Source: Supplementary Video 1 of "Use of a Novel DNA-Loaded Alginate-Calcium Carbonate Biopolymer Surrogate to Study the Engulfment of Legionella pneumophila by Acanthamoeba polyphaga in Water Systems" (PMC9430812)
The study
The authors made alginate-calcium carbonate microparticles similar to stationary-phase Legionella pneumophila in size, shape, surface charge and hydrophobicity, and test whether they can stand in for the bacterium in studies of its interaction with the free-living amoeba Acanthamoeba polyphaga.

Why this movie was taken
It is part of the live imaging of amoeba trophozoites with the surrogate, probably the session at the start of coincubation (0 h). A trophozoite monolayer is in dechlorinated, filter-sterilised tap water at 30°C, with 200 particles added per amoeba. Single composite panel: confocal bright field (grey) plus fluorescence (red) from alizarin red-S, which binds calcium in the particles. No live bacteria are present. Methods give one image every 15 s; no clock is printed and the playback interval is not confirmed. Scale bar 25 µm.

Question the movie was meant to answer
Where are the particles relative to the trophozoites, and how do the trophozoites move and behave around them?

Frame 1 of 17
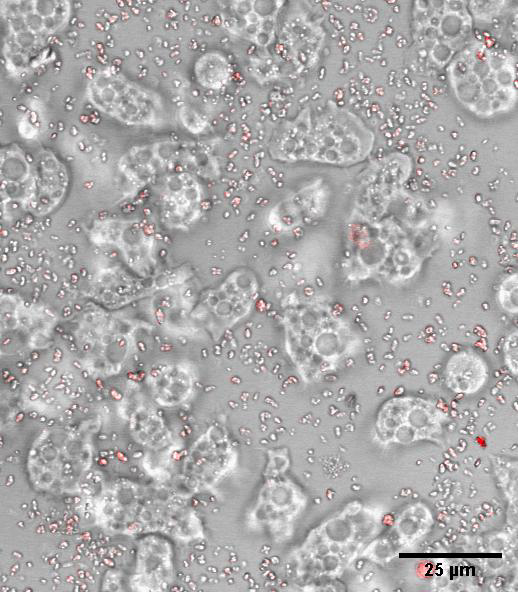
Acanthamoeba trophozoites live by crawling over surfaces and eating bacteria. Actin-driven pseudopods and spiky acanthopodia probe the substrate, particles that stick are drawn into phagosomes, and these fuse with lysosomes for digestion. Legionella survives by blocking that last step. The surrogate copies the bacterium's size and surface but has no effectors, so it tests how far physical properties alone govern contact and uptake by the amoeba.

Here most trophozoites are spread and irregular, about 15–25 µm long, some with ragged or tapering margins that suggest attached, motile cells. Their cytoplasm is packed with clear round vacuoles. Some are probably digestive; one large vacuole in a cell may be the contractile vacuole, which in other work expels the water that floods in from a dilute medium such as tap water. A few cells are compact, granular spheres, perhaps rounded up or loosely attached; one frame cannot show whether they are encysting.

Most particles lie in the spaces between amoebae, singly or in small clusters, with uneven alizarin signal. Some touch cell margins, and a few signals overlap cell bodies, including a diffuse patch in a heavily vacuolated amoeba right of centre. This could be ingested calcium-rich material, but a single projected view cannot exclude particles above or below the cell.

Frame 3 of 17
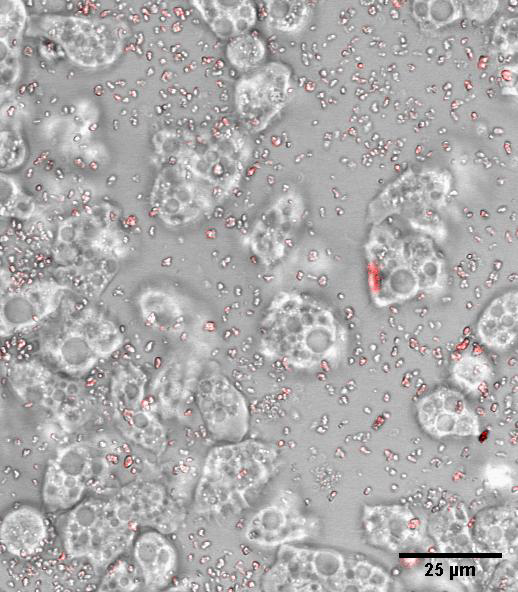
The trophozoites are crawling actively, so the amoebae sweep through particles that have no motility of their own. The loose particles are not fixed, though: most shift by several micrometres between images, as Brownian motion would do to objects this small, so they are not firmly stuck to the substrate. Several cells have shifted and reshaped by a good part of a body length, probably by extending actin-rich pseudopods and retracting the rear. A heavier granular cluster and a strongly labelled particle in the open gaps move less, and the amoeba near that particle now touches it with its tapered edge. Motility is uneven: the central amoeba stays nearly in place and becomes rounder, and its large vacuole persists without visible discharge.

The alizarin-positive patch in the vacuolated amoeba travels with the cell, first compact, then stretched along its margin. That makes a stray particle less likely and fits calcium-rich material in a deformable compartment or stuck to the surface. No engulfment can be followed from start to finish, and most particles remain outside. One granular sphere has been displaced without spreading, consistent with loose attachment.

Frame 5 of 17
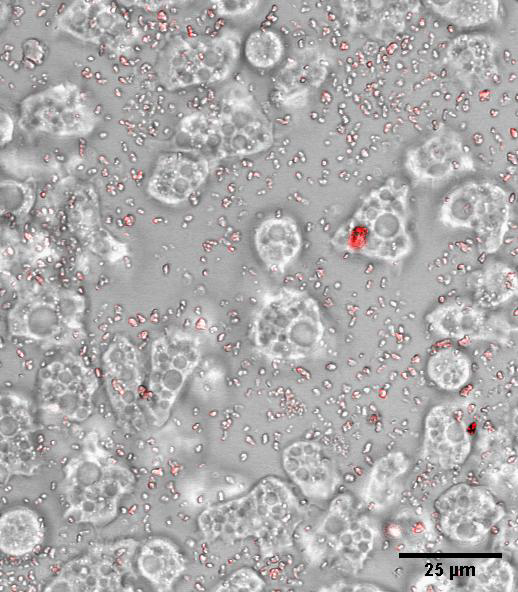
The amoebae keep crawling and handling particles, and the labelled trophozoite now gives the strongest case for material inside a cell. As this amoeba changes from blocky to tapered, its alizarin-positive cargo turns from a streak along the margin into a compact block beside the large vacuole, apparently with cytoplasm around it. This favours a phagosome over a particle stuck outside, although one projected view cannot prove it. My earlier note favoured a deformable compartment, but a stiff, flat aggregate swinging from edge-on to face-on explains the changing outline equally well.

Contact elsewhere has not become visible uptake. The strongly labelled particle on the right stays at its amoeba's margin while the cell reshapes, shifting only about 3 µm, which suggests adhesion or pushing. Lower left of centre, two tapered amoebae now flank a small particle cluster that stays nearly in place, so binding to a passing amoeba is probably not always strong enough to drag particles along. The central amoeba remains nearly stationary, its large vacuole still undischarged.

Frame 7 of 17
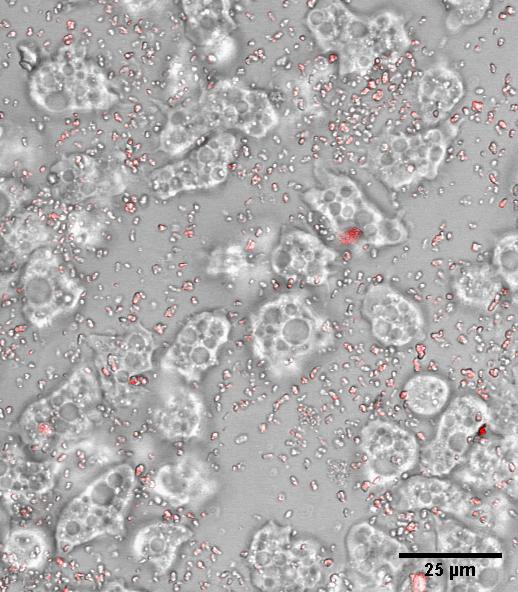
The labelled amoeba reorganises around its cargo rather than carrying it away: its body swings from a triangle to a long, spread shape, yet the alizarin-positive patch ends near its earlier place. Its signal fades, then partly recovers at the cell's lower edge. A change in height or tilt explains this better than dissolution and calcium release. Because the patch now reaches the margin, my case for a phagosome is weaker; surface attachment remains possible. A second labelled spot overlaps a lower-left amoeba, with the same ambiguity.

Particle contacts are uneven in outcome. Of the two amoebae flanking the small cluster, one moves off without it while the other now overlaps it; the strongly labelled particle stays at its cell's edge, still not engulfed. Loose granular clusters drift about 5–7 µm in different directions, probably through local flow or cell pushing, so they are less anchored than I suggested. The compact amoeba above the central cell spreads again, showing that its rounding was reversible, not encystment.

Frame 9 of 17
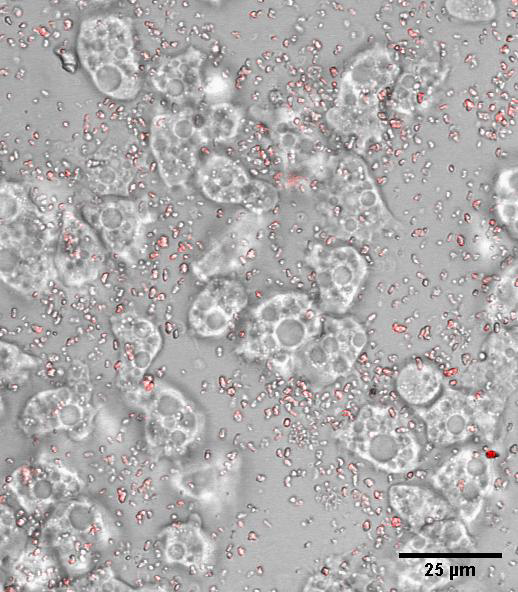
The labelled amoeba, which had been reshaping in place, now crawls away and apparently takes its cargo with it. The alizarin-positive patch travels about 19 µm in two steps. It sits at the trailing edge as the cell narrows, then becomes a faint streak beneath a blurred body, probably through a change in height or tilt. This rear position fits material gathered at the uroid, the retracting tail where crawling amoebae often collect debris, as well as a phagosome swept backward. It supports attachment or containment, not proven ingestion.

Upper left, an amoeba moves about 9 µm with a refractile fragment following at its margin, so towing by surface adhesion is plausible here. The strongly labelled particle apparently passes from its former partner to the edge of a neighbouring amoeba, so that contact was reversible. The small cluster remains pinched between two amoebae, not visibly engulfed. The central amoeba stays put with its large vacuole intact while a neighbour crawls up against it.

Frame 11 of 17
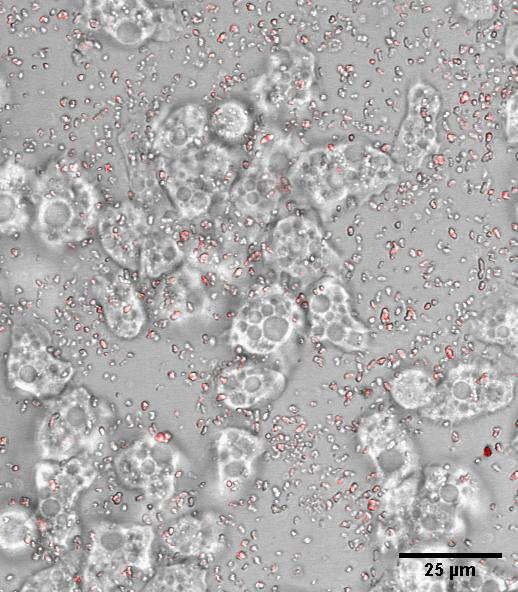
The amoebae keep sorting contacts into those that hold and those that break, and the small cluster below and left of centre now shows firm attachment. Its two partners separate, and the lower one carries the cluster about 13 µm at its trailing margin, so binding to a passing amoeba can be strong enough to drag these particles. The cluster stays at the edge, so adhesion at the uroid fits better than engulfment. The strongly labelled particle does the opposite, left alone in open medium as its neighbour withdraws.

In the lower-left amoeba, a faint labelled patch stays beside the large vacuole as the cell elongates, making it a second candidate for internal cargo. The original labelled cargo is surrounded by cell body, then dims to a small mark near another amoeba, so its fate is ambiguous.

The central amoeba keeps its vacuole while a neighbour slides round its margin and separates. The upper granular sphere, blurred in recent frames, is sharp again and still round. It is probably the same cell throughout, so it changed height rather than arriving new, which fits a loose attachment.

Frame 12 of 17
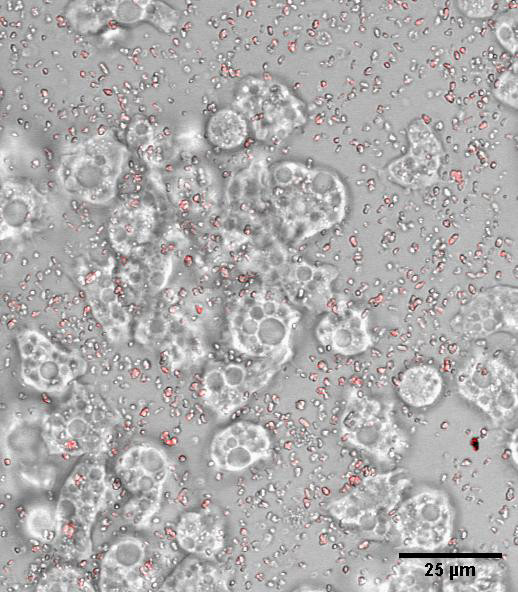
The amoeba that towed the small cluster has now moved away from it, so the attachment I called firm was only temporary. The cell shifts and draws its upper edge in to a smooth, rounded outline, leaving the cluster about 3 µm away in open medium. Probably the retracting membrane pulled hard enough to break a weak bond, with no sign of engulfment.

The lower-left amoeba holds on to its material. It straightens and slides about 5 µm sideways, and two alizarin-positive patches shift with its large vacuole, one nearby and one toward its lower end. This strengthens the case for carried cargo, internal or stuck. A faint patch below the vacuole of the amoeba above becomes brighter, more likely by coming into focus than by new uptake.

The strongly labelled particle moves about 3–4 µm with no cell touching it, much like the jitter of loose particles around it, so Brownian motion or slow drift can move particles without an amoeba. The right-hand granular sphere stays round as its neighbour pulls away.

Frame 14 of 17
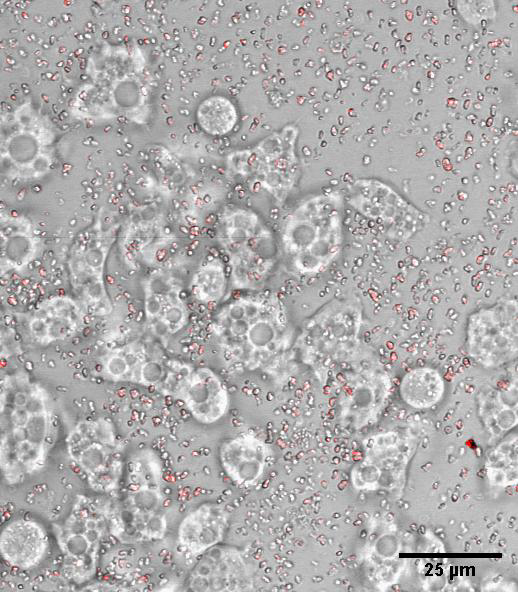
The amoebae are gathering: cells have been leaving the upper-right medium, where their cover is now about a fifth of the area, while a crowd of overlapping bodies persists around and left of the central cell. What draws or holds them together cannot be read here. An amoeba still in the open area crosses about 14 µm of particle-rich medium without obvious labelled accumulation, so encounter alone does not ensure capture.

One lower-left trophozoite gives the best evidence so far that material can move with a cell. Its alizarin-positive patch keeps about 5 µm from the large vacuole as the cell stretches thin, then shortens, and ends about 11 µm away. This fits a phagosome or firm surface attachment; the later dimming is more likely focus or tilt than digestion this quickly. In the elongated amoeba below it, the two patches are no longer clear.

In the crowd, a diffuse patch resembling the original cargo briefly overlaps a vacuolated amoeba, then fades. It may be that cargo, but its path is broken.

The small cluster is at the edge of what is probably its former carrier again, then lies beside it about 9 µm from where it was left, so contact is repeated rather than decisively broken. The granular spheres stay round, and the central amoeba's vacuole persists.

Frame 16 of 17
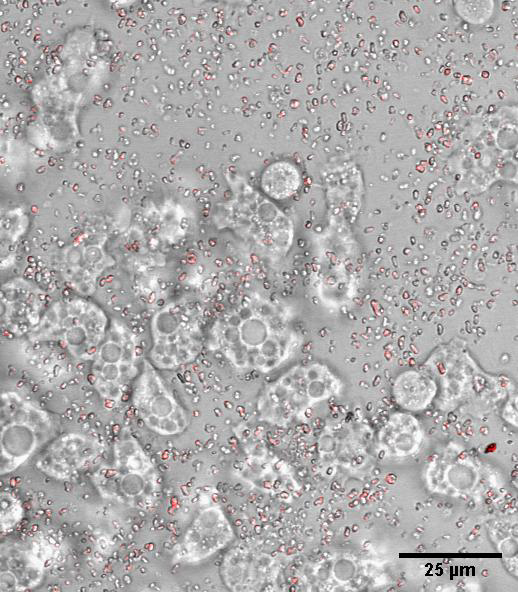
The amoebae keep gaining and losing contacts by crawling, and not only with particles. The upper granular sphere first meets the tip of an irregular amoeba, then shifts about 18 µm and ends against that cell's flank without spreading. A debris clump nearby hardly moves, so bulk flow is unlikely; the crawling cell probably pulled or rolled a weakly attached neighbour.

On the right, a blurred body beside the strongly labelled particle is followed by a sharp, spread amoeba, probably a cell settling onto the substrate. The particle, displaced about 8 µm, lies roughly 2 µm from its margin, so it may have been pushed, but no contact is resolved and it is not engulfed.

In one lower-left amoeba, an alizarin-positive patch stays roughly 5–6 µm from the large vacuole as the cell changes from elongated to broad. This again fits carried cargo, internal or stuck. The small cluster near it lies free of cells, so repeated contact has not led to visible uptake. The central amoeba's vacuole persists. The upper-right medium stays nearly free of amoebae but full of particles, so the cells' gathering has not swept particles along with it.

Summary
*Acanthamoeba* trophozoites feed by crawling, which brings their surface against food, and by enclosing adherent particles in phagosomes. Over 16 images (3.75 min if they are 15 s apart, unconfirmed; the file's last frame is blank), the amoebae crawled, reshaped and repeatedly touched the non-motile surrogate particles, but no engulfment was visible from start to finish.

One trophozoite already overlapped an alizarin-positive patch at frame 1. The patch was compact beside the large vacuole by frame 5 (1 min), and travelled about 19 µm with the cell between frames 7 and 9 (1.5–2 min). It then dimmed among crowded cells. A similar patch overlapped a vacuolated amoeba at frame 13, perhaps the same cargo, but the track is broken. It was carried; whether inside or on the surface remains open. Another amoeba towed a small cluster about 13 µm by frame 11 (2.5 min), moved off it by frame 12 and probably touched it again by frame 14 (3.25 min). The strongly labelled particle met several cell margins, yet stayed outside. From about frame 11 amoebae left the upper-right medium, where cell cover fell from about half to a fifth of the area, while others stayed crowded around the central cell. Matching cells between frames is sometimes uncertain.

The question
The movie answers the question partly. Most particles lie between trophozoites throughout; some touch cell margins and a few overlap cell bodies. Loose particles jitter by several micrometres between images, probably by Brownian motion, so contact comes from both particle jitter and cell crawling. The amoebae push, tow and release particles, and often cross dense areas without obvious accumulation. Frames 1–9 show the carried patch, 9–14 the towed and released cluster, and 12–16 lower-left amoebae whose patches move with them. Frame 5 is the best single view of possible internal cargo. One optical view cannot separate a phagosome from material above, below or stuck to the membrane. Particles in focus per open area rose from about 6–7 to 9 per 100 µm², by settling or a focus shift, so the movie shows no net depletion by feeding. Without a particle-free control, it cannot show whether particles caused the gathering or any other behaviour.

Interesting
Crawling amoebae leave short-lived, particle-poor footprints. Ground covered by a cell two or three images earlier (30–45 s) held about a quarter fewer particles than ground not covered then, whereas ground about to be covered showed no deficit; after six images the shortfall was about an eighth. Cells may displace, carry or ingest particles, or simply shield the surface from settling ones, with jitter refilling the gap. I am fairly sure of the pattern, unsure of the cause. Cytochalasin D-treated cells and z-stacks would test this.

The central amoeba, which crept about 18 µm overall, keeps one clear round body of roughly 5–7 µm in every image. In other work the largest vacuole of *Acanthamoeba* is the contractile vacuole [PMC5155589], but it never visibly empties here. It may have refilled between images, or be a long-lived digestive vacuole or even the nucleus, although the prominent nucleolus expected there [PMC4173000] is not resolved. I am confident it recurs, but not of its identity. Imaging every second, a DNA stain and a fluid-phase endocytic tracer would separate these.

The right-hand granular sphere stays about 9–10 µm wide without spreading, although its neighbours crawl past it. It could be a resting, encysting or dying cell. I am confident of its persistence, not its state. Viability dye, calcofluor white for cyst-wall cellulose and longer imaging would distinguish these.

